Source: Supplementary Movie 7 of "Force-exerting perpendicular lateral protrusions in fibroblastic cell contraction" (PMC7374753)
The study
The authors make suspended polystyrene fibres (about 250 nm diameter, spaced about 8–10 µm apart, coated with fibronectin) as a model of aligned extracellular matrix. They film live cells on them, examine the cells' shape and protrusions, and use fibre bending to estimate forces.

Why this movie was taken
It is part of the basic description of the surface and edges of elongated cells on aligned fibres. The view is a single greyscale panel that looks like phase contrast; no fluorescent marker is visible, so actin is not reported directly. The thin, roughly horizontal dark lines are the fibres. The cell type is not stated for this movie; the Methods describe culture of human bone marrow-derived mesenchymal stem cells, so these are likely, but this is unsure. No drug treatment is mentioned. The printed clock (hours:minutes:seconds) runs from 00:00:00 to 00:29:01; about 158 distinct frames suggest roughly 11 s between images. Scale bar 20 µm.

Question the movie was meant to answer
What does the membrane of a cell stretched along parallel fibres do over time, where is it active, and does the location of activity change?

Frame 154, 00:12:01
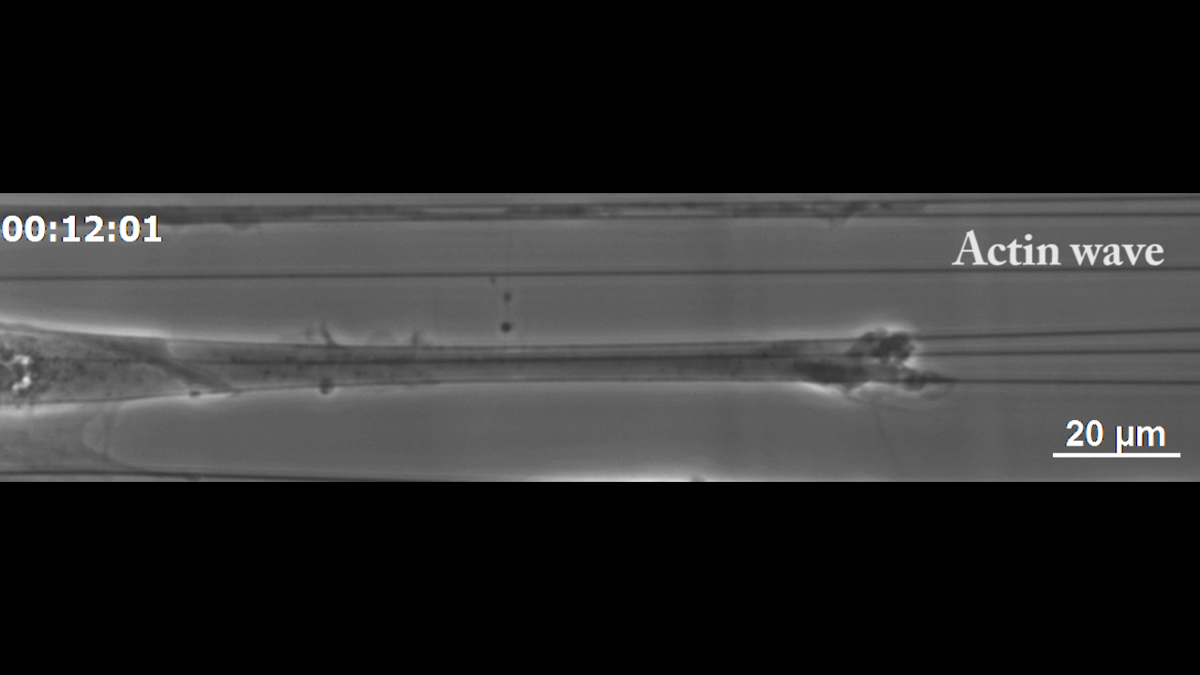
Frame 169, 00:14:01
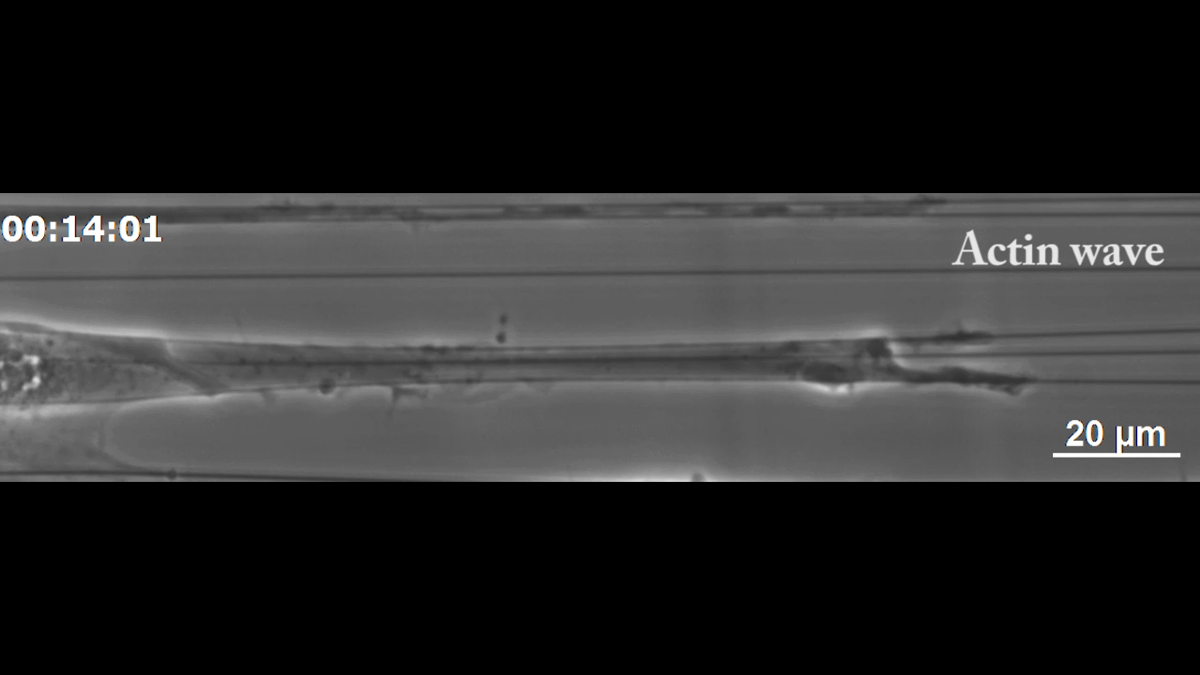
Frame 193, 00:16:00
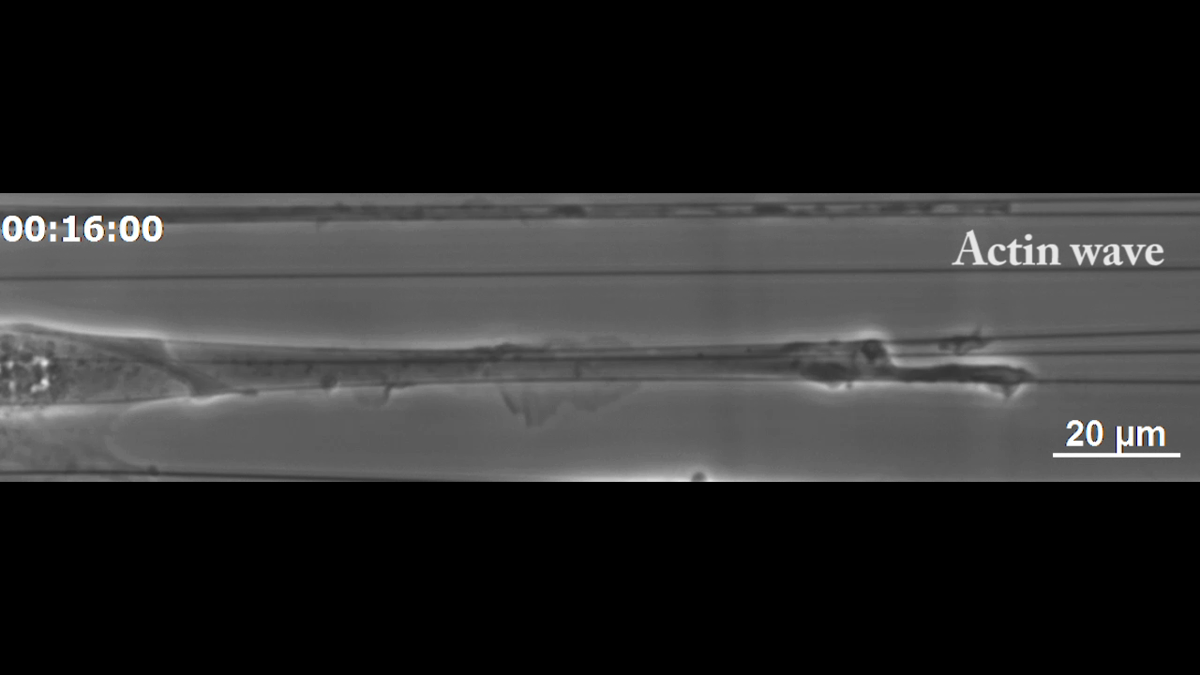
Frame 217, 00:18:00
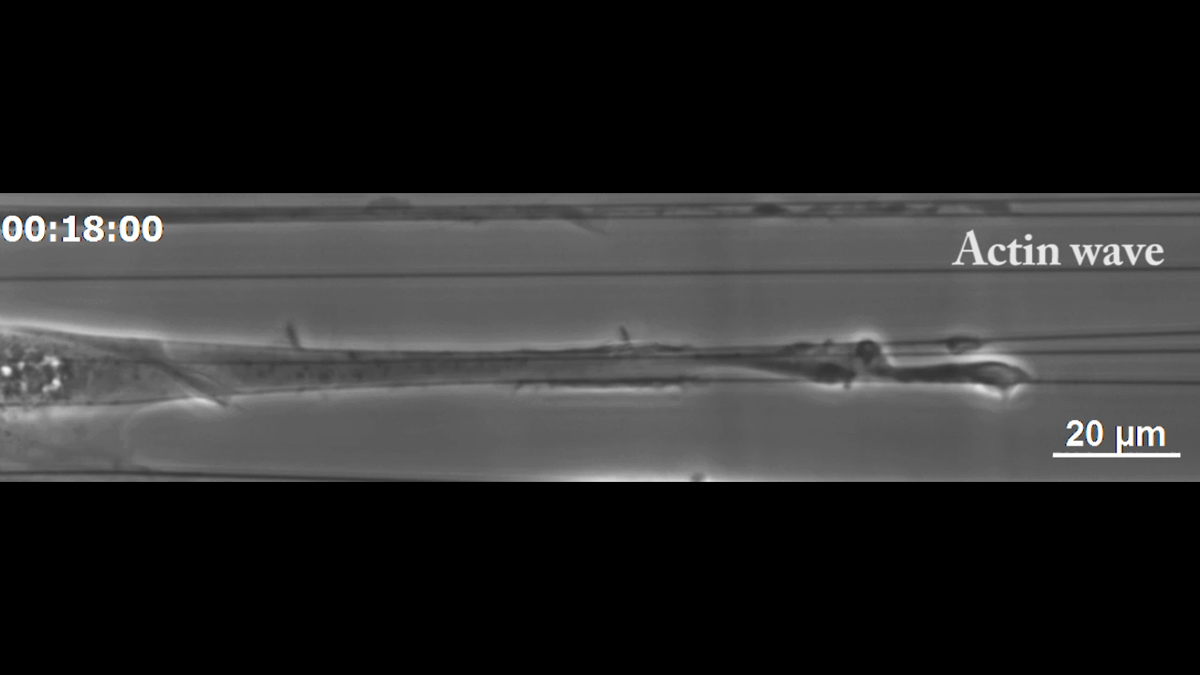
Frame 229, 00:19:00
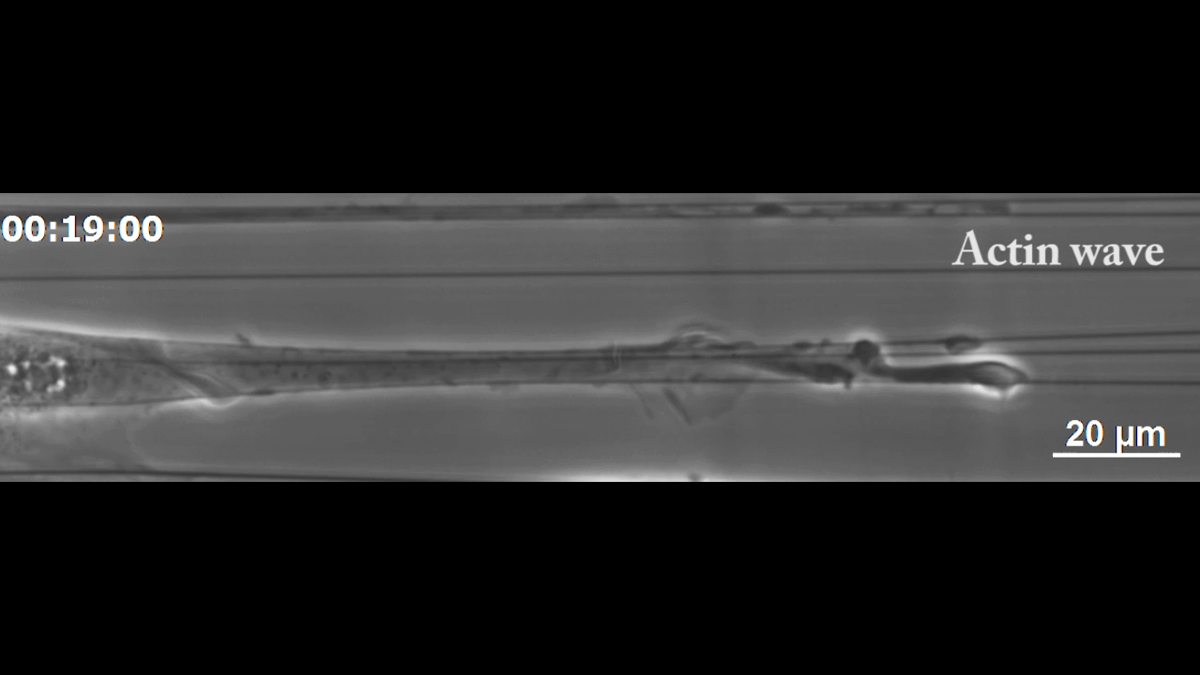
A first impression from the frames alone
Part of the slow bodyward creep is shared by unconnected objects. Seen, read by eye from the contact sheets: from about 00:22 to 00:29 the twine node and the dark speck near the lowest fibre shift bodyward by roughly 1 µm, in the same direction as the knot and upper clump (about 1-2 µm). Objects on separate fibres should not share this motion unless the sample drifts or the fibres move lengthwise. This weakens the summary's hidden link between clump and knot and part of the reported slow arm slip. From 00:18 to 00:22 clump and knot move about 1.5 µm while the speck hardly moves, so some coupling may remain. The body's tipward advance runs against this drift and is not explained by it.

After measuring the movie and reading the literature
Shared creep is probably not sample drift
Six tracked dark bodies and cell ends all creep at least 1 µm the same way in the last minutes, but faint marks on five of five readable fibres hardly move along, so sample drift is an unlikely main cause; what pulls each body was not tested.

The first reader saw the clump, knot, twine node and speck creep bodyward late in the movie and blamed drift or lengthwise fibre motion. The creep is real; drift as the main cause is not supported. No cut or tension measurement exists, and the speck's own fibre could not be read, so the cause remains inferred.

The file holds 30 images one minute apart. From 00:23 to 00:29, 6 of 6 tracked objects move bodyward: clump 1.6 µm, knot 1.1, speck 1.1, node 1.0, a second cell's tip 1.8, arm tip 4.1. From 00:18 to 00:22 clump and knot move about 1.7 µm, the speck little.

Drift needs equal steps. The speck turns back after 00:27 as clump, knot and arm tip accelerate. Against this, speck and node share one step of +0.7 pixel and correlate at +0.45, and clump, knot and arm tip share their acceleration. Six steps are too few to settle it.

Fibre marks are the stronger test. On 4 of 5 fibres they match at lag 0 and on the fifth, F5, at -1 pixel (0.16 µm); a 7-pixel artificial shift is recovered on all five. On 4 of 4 fibres tested the marks follow sideways bending, so they are not camera dirt. F5 goes partly against my reading: its lag is -2 pixels on a longer baseline and was -3 in a cruder analysis. Up to about 0.5 µm of the knot's 1.1 µm might therefore be fibre motion.

The objects are not unconnected. Threads tie the node to both cells, and it ends about 1.5–2 µm below its fibre, toward the main cell. The speck touches the bright edge of a lower cell. Body granules advance 5.9 µm the other way.

In Movie 16, three pieces of debris on bare fibres moved 0, 0.9 and 3 pixels lengthwise, and a fibre mark 0.1 (2.9 sideways), while a bead on the cell travelled 355 (match only 0.78). In Movie 1 the two supports moved +0.9 and -1.8 pixels; a similar droplet left a fibre, seen by eye, its track having failed. Movie 10 showed no such object.

The simplest account is separate withdrawal of cell ends and one failed twine along a common axis. Protrusion and rear retraction on suspended fibres is already described (PMC9982589). Fig. 2a, which cites this movie, shows only ruffles before the node forms. What remains is a check: drift does not remove the clump–knot link, nor does this prove one. Low interest.

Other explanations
Stage or sample drift: predicts equal simultaneous shifts and shifted marks on every fibre. Against: lag 0 on 4 of 5 fibres, injected 7 px recovered on 5 of 5, speck reverses as others accelerate. For: bodyward F5 lag, speck and node share one +0.7 px step. As main cause about 5%.
Lengthwise sliding of single fibres: against for F3 (node) and F4 (clump), 0 to -1 px; F6 0 px; possible small part on F5 (-1 to -2 px, -3 in the cruder version); untested for the speck's fibre. As main cause for some object about 12%.
Shape or focus change: affects clump and arm-tip outlines (match 0.71); main cause about 3%.
Mechanical link between clump and knot: equal motion at 00:18-00:22 and step r +0.45 fit it; both correlate with the arm tip, so three shortening ends of one cell fit as well. Undecided.

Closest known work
PMC9982589 (opened, passages; nearest): on suspended fibres, protrusions lengthen and retract to the body and trailing edges retract. Same: ordinary withdrawal along a fibre. Differs: glioma and other cells, no tethered node, no fibre-mark check.
PMC7374753 (source, opened): twines bind neighbouring fibres and pull them inward; no account found of a node leaving the fibre.
PMC10497540 (opened, passages): coiling ruffles and edges on fibres, reduced at retracting edges; no such bodies.
PMC11473597 (abstract only): migrasome swellings on retraction fibres; a resemblance, untested.
PMC5809563 (opened by keyword, only the reference list returned).
Left as new: only the check that this movie's fibres stay nearly still, and one node leaving its fibre.

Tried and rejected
Registration to debris: none fixed in view, so fibre texture was used. Minimum-intensity kymographs replaced, as they could hold camera pattern; their F5 lag of -3 px is nevertheless reported. F3 texture at x 520-660 gave scattered lags (-4.1 to +3.9 px, low r) for single images and is not used. F3 bending read as caused by the node: rejected, it is larger far left of the node. F1 trace hit the image border. Left droplet hidden by ruffles. Movie 1 droplet track failed (match 0.63). An earlier draft gave the drift claim 88% and a residual limit of 0.3 µm; lowered for the F5 lags.

